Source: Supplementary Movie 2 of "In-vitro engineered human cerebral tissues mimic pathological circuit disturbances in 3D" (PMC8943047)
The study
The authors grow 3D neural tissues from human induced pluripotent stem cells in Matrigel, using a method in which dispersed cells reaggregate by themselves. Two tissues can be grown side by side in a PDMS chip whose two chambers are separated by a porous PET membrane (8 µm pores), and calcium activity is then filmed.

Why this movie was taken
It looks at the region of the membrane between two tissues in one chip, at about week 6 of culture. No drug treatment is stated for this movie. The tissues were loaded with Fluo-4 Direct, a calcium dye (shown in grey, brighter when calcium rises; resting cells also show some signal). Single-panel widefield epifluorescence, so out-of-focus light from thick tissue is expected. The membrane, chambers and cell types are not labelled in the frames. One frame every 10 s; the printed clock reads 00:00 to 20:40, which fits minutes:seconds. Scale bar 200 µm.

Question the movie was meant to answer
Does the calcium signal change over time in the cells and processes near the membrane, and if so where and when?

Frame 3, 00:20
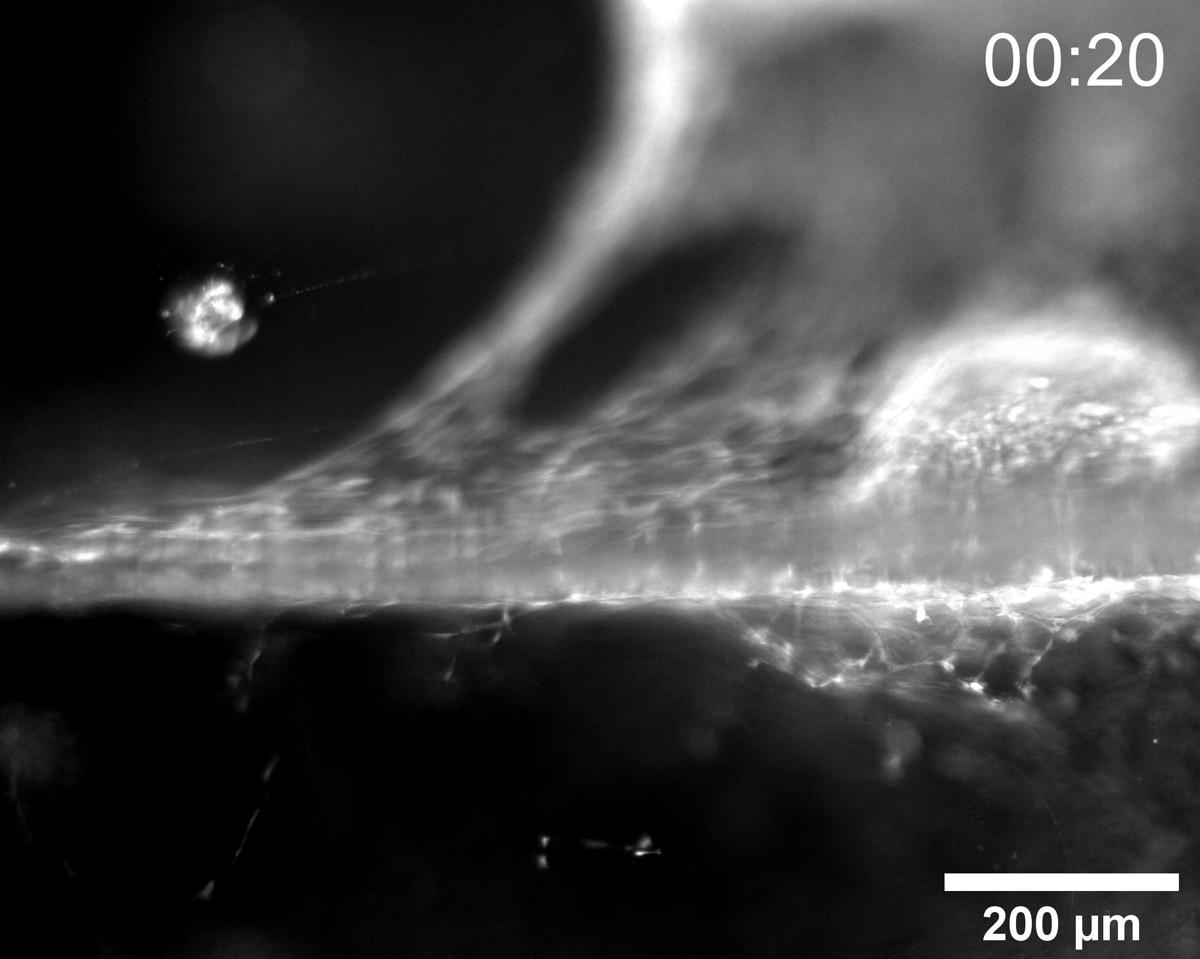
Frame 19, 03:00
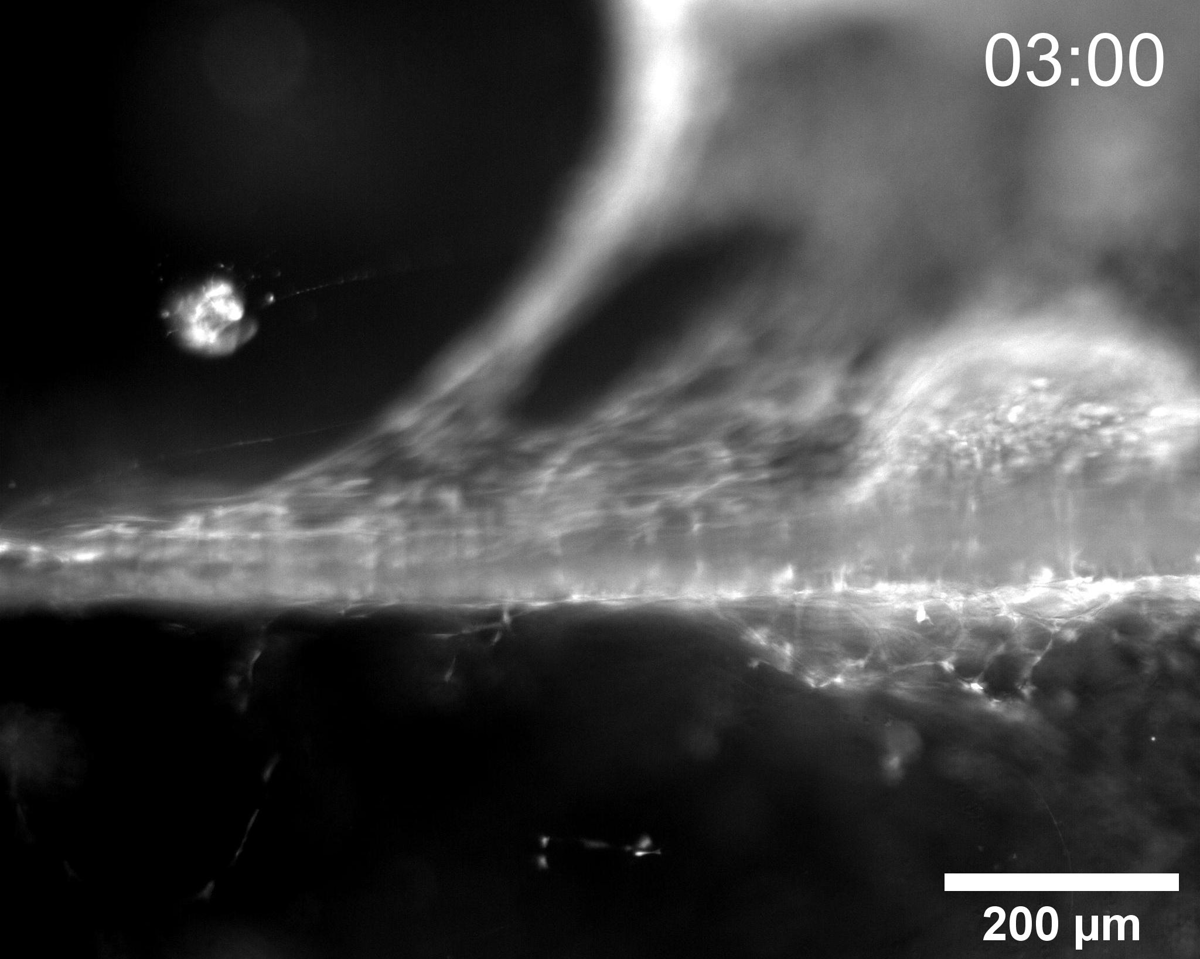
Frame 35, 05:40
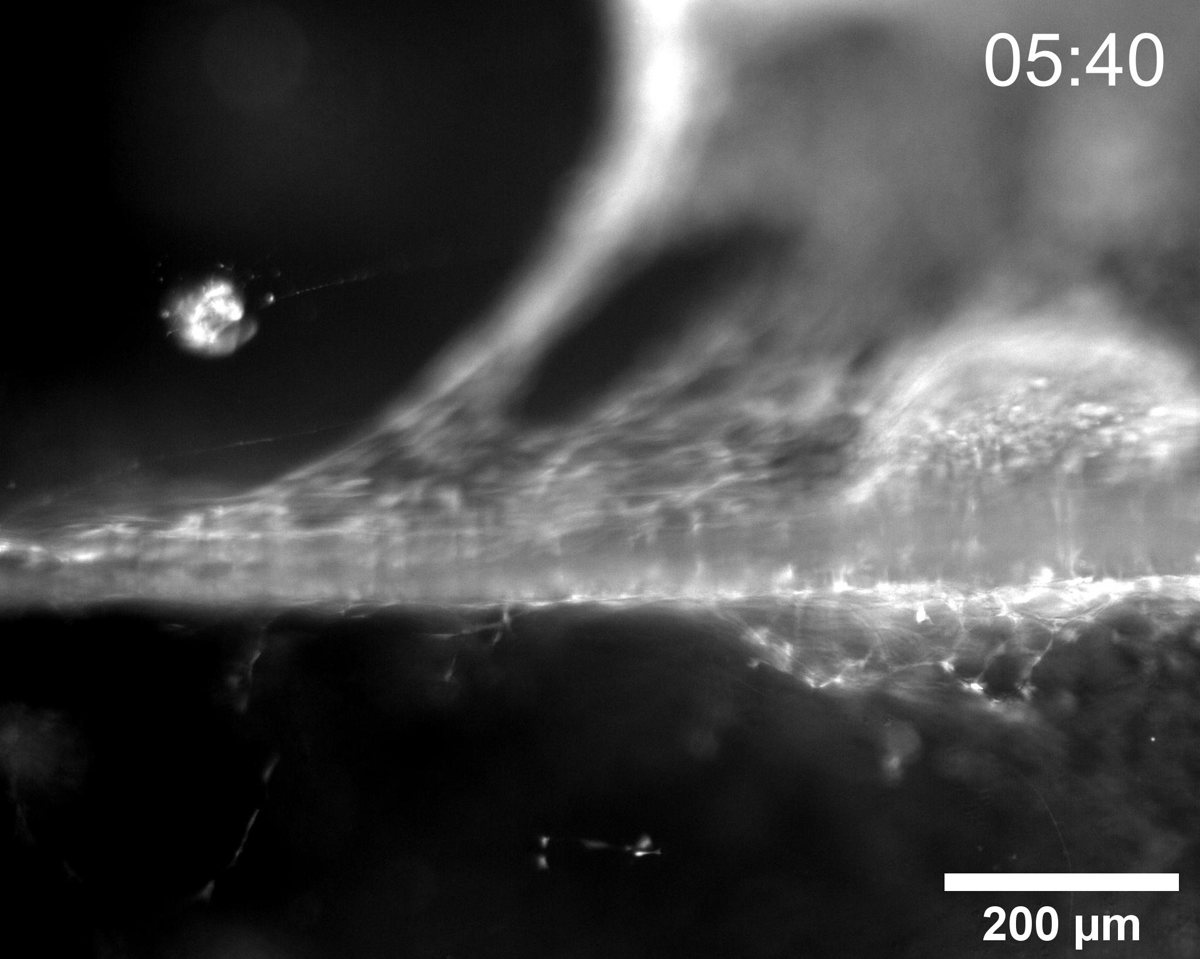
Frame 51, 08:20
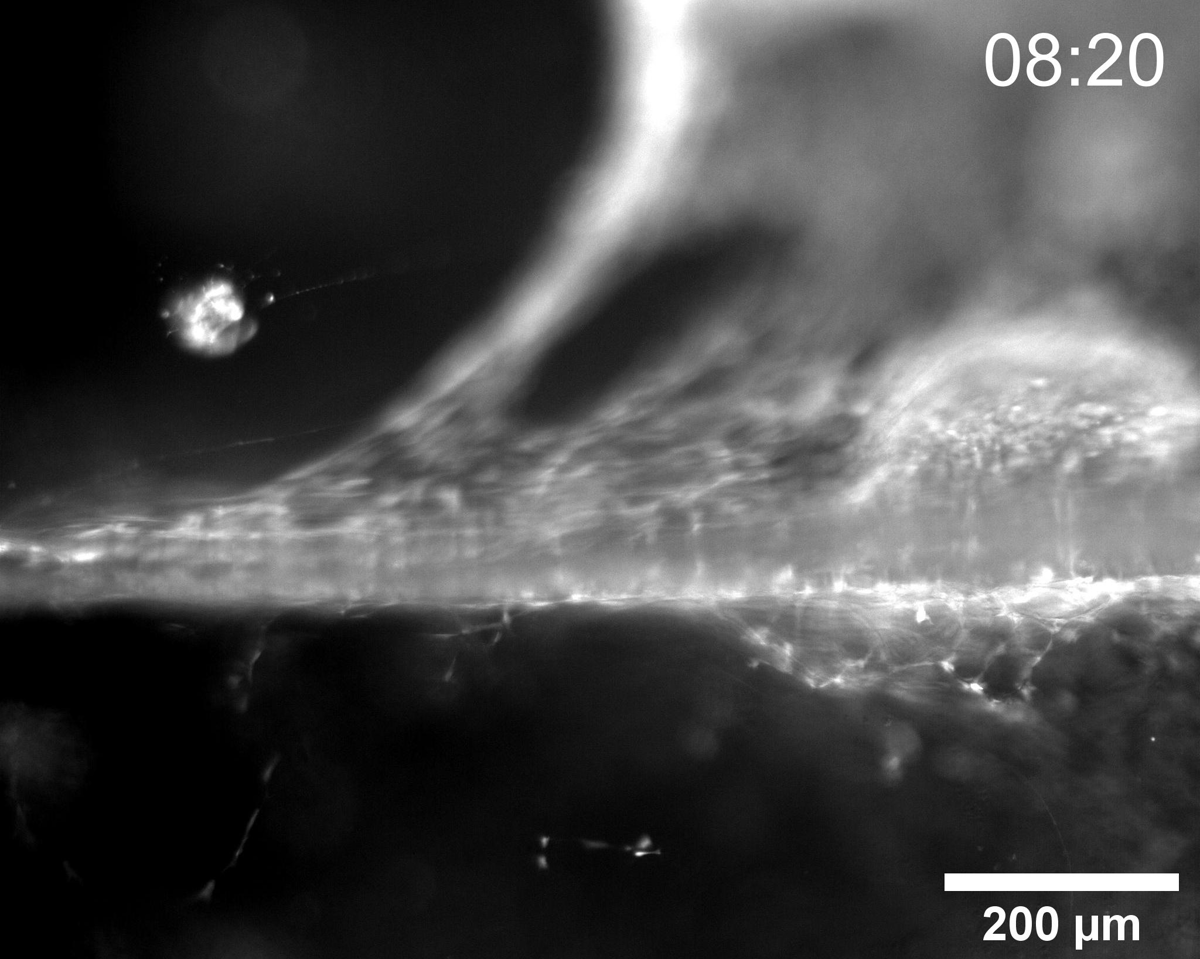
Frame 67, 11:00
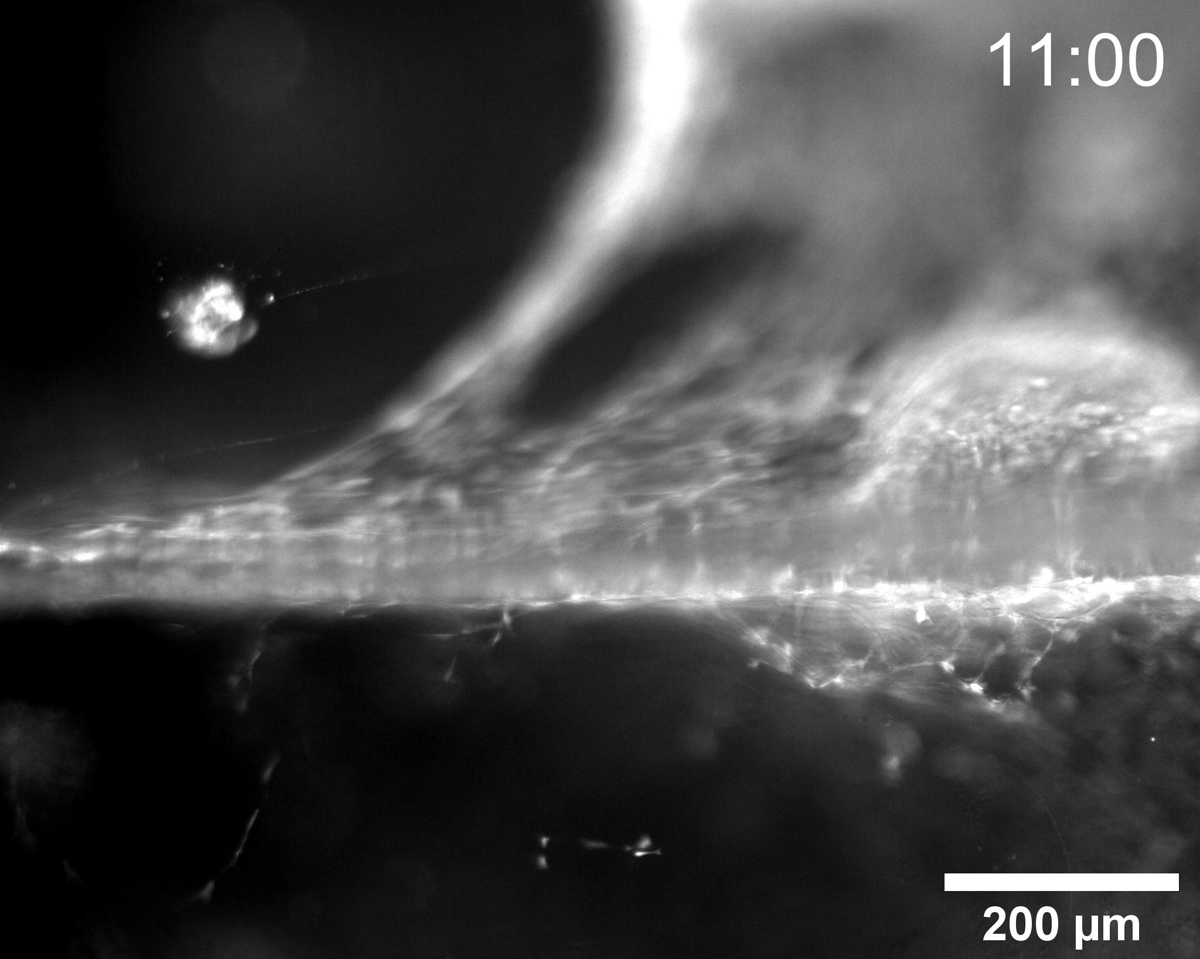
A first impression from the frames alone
Streaks across the membrane band flash repeatedly at fixed places. Movie (measured in the notes): one streak flashes at 00:40, 04:40 and 09:20, a second at 02:20, 06:00 and weakly 10:00, and a third at 11:00 and 12:20. The clearest light the whole band within one 10 s sample, by about 13-15%. Return to the same places argues against noise. Inference: neurites or small bundles at or in pores with a slow calcium cycle. This is the movie's closest candidate for living links between the tissues, but no signal is followed past either edge.

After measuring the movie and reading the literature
Membrane flashes look like repeated optical copies
Real calcium flashes recur at fixed spots on the membrane between two lab-grown brain tissues, but most are stacks of similar patches lighting together, which may be one cell or process seen several times through the plastic; a nerve fibre crossing the membrane is not shown.

The flashes are real. Small regions of the band between the tissues brighten for 20-50 s and fade, at the reader's times: x=310 at 00:40, 04:40 and 09:20; x=368 at 02:20 and 06:00; x=348 at 11:00 and 12:20. Positive events outnumber negative ones 19 to 1 and drift is under 0.2 px. Two cautions: the 00:40 flash overlaps start-up brightening, and the weak 10:00 flash sits beside the second streak and may be another source.

They are also published. Supplementary Fig. 3c plots the first two streaks with arrows at the same times, as activity of connections across the membrane. Only the third, later than the plotted window, is not shown.

What remains open is what the streaks are. A fibre in a pore should appear as a thin line. Instead 15 of 19 band events have two or more separate maxima, against 6 of 27 transients in tissue outside the band in the same movie. In 11 of 19, at seven positions, the first two patches are 19-26 px (16-22 um) apart, and in 9 of those 11 they tilt the same way. At four sites traced, patches rise together (correlations 0.79-0.98). Beyond the lower edge the change is near zero and just above the band it is weakly related. My preferred inference is that real calcium sources on or along the membrane are each seen more than once through the transparent, blade-cut strip viewed edge-on.

Several results count against that. Four of 19 events are single, including all three strong ones at x=36. Movie 3, from another recording of the same chip type, shows compact bodies with a one-sided wing (20 of 28 events) but no stacks in the 12 brightest. Whole-patch comparison does not separate a shifted copy from a flipped one, and one site fits a flip better. Resting texture repeats in parts of the band but shows no isolated repeat where the three streaks lie. At one frame per 10 s, coupled neighbouring structures would also look simultaneous.

So: flashes seen; stacked patches seen in most events of one movie; optical copying inferred and its mechanism untested; crossing neurites neither shown nor excluded. Work with traced axons or stimulation shows links more directly (PMC8433170, PMC11006899). A focus series through the band, a bead on one face of a bare membrane, or a sparse label in one tissue would decide.

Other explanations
(1) Neurites or bundles crossing in pores (reader and paper), about 20%. For: real transients at fixed x spanning the band. Against: separate horizontal or tilted patches rather than a continuous line, many wider than an 8 um pore; no clear co-signal past either edge. Not excluded: a crossing fibre could feed a patch out of focus. (2) Two or three real structures stacked across the band and firing together (parallel processes or coupled cells), about 15%. For: 10 s sampling cannot exclude coupling; flipped and direct fits are similar; spacing varies. Against: similar spacing at 7 positions firing at unrelated times. (3) One soma blurred by ordinary defocus, about 10%. For: x=36 blobs; Movie 3 bodies with wings. Against: defocus does not give separate maxima. (4) Drift, lamp or frame artefact for the flashes: under 1%.

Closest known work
Nearest: PMC8943047 (source, opened): same streaks and times, read as active connections; what is left as new is only the count of stacked patches and the doubt it casts. PMC11006899 (opened, passages): cerebral organoids joined by a visible axon bundle, tested by recording and optogenetics; no membrane. PMC8433170 (opened, passages): microtrench-linked cultures with DiI-traced axons and evoked propagation, the sort of test missing here. PMC6195627 (opened, passages; abstract): neurites extend through track-etched membranes (0.8-5 um pores), so crossing is plausible; no calcium imaging across it in what I read. PMC7345240 (opened, passages): engineered micromirrors give extra views of one object; same principle, deliberate. No paper on duplicated calcium signals at a porous membrane found in 8 searches.

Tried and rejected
Drift, lamp flicker and start-up change for the flashes: rejected, except frame 5 partly confounded. Simple mirror image: patch tilt speaks against it in 9 of 11, but whole-patch correlations cannot decide and D's flipped fit was higher. Triplets in Movie 3: none in 12. 'Every streak is a triplet': rejected, 11 of 19 have three or more maxima and 4 of 19 have one. Frame 61 as one line: weaker lower peaks appear in a check. Spacing growing smoothly with x: not established. Process running along the upper edge as the source: edge tails correlate only 0.30-0.57 with the streak and are near zero for D, so not claimed. The y=518 line lit with x=152 at frame 46 but not 56.

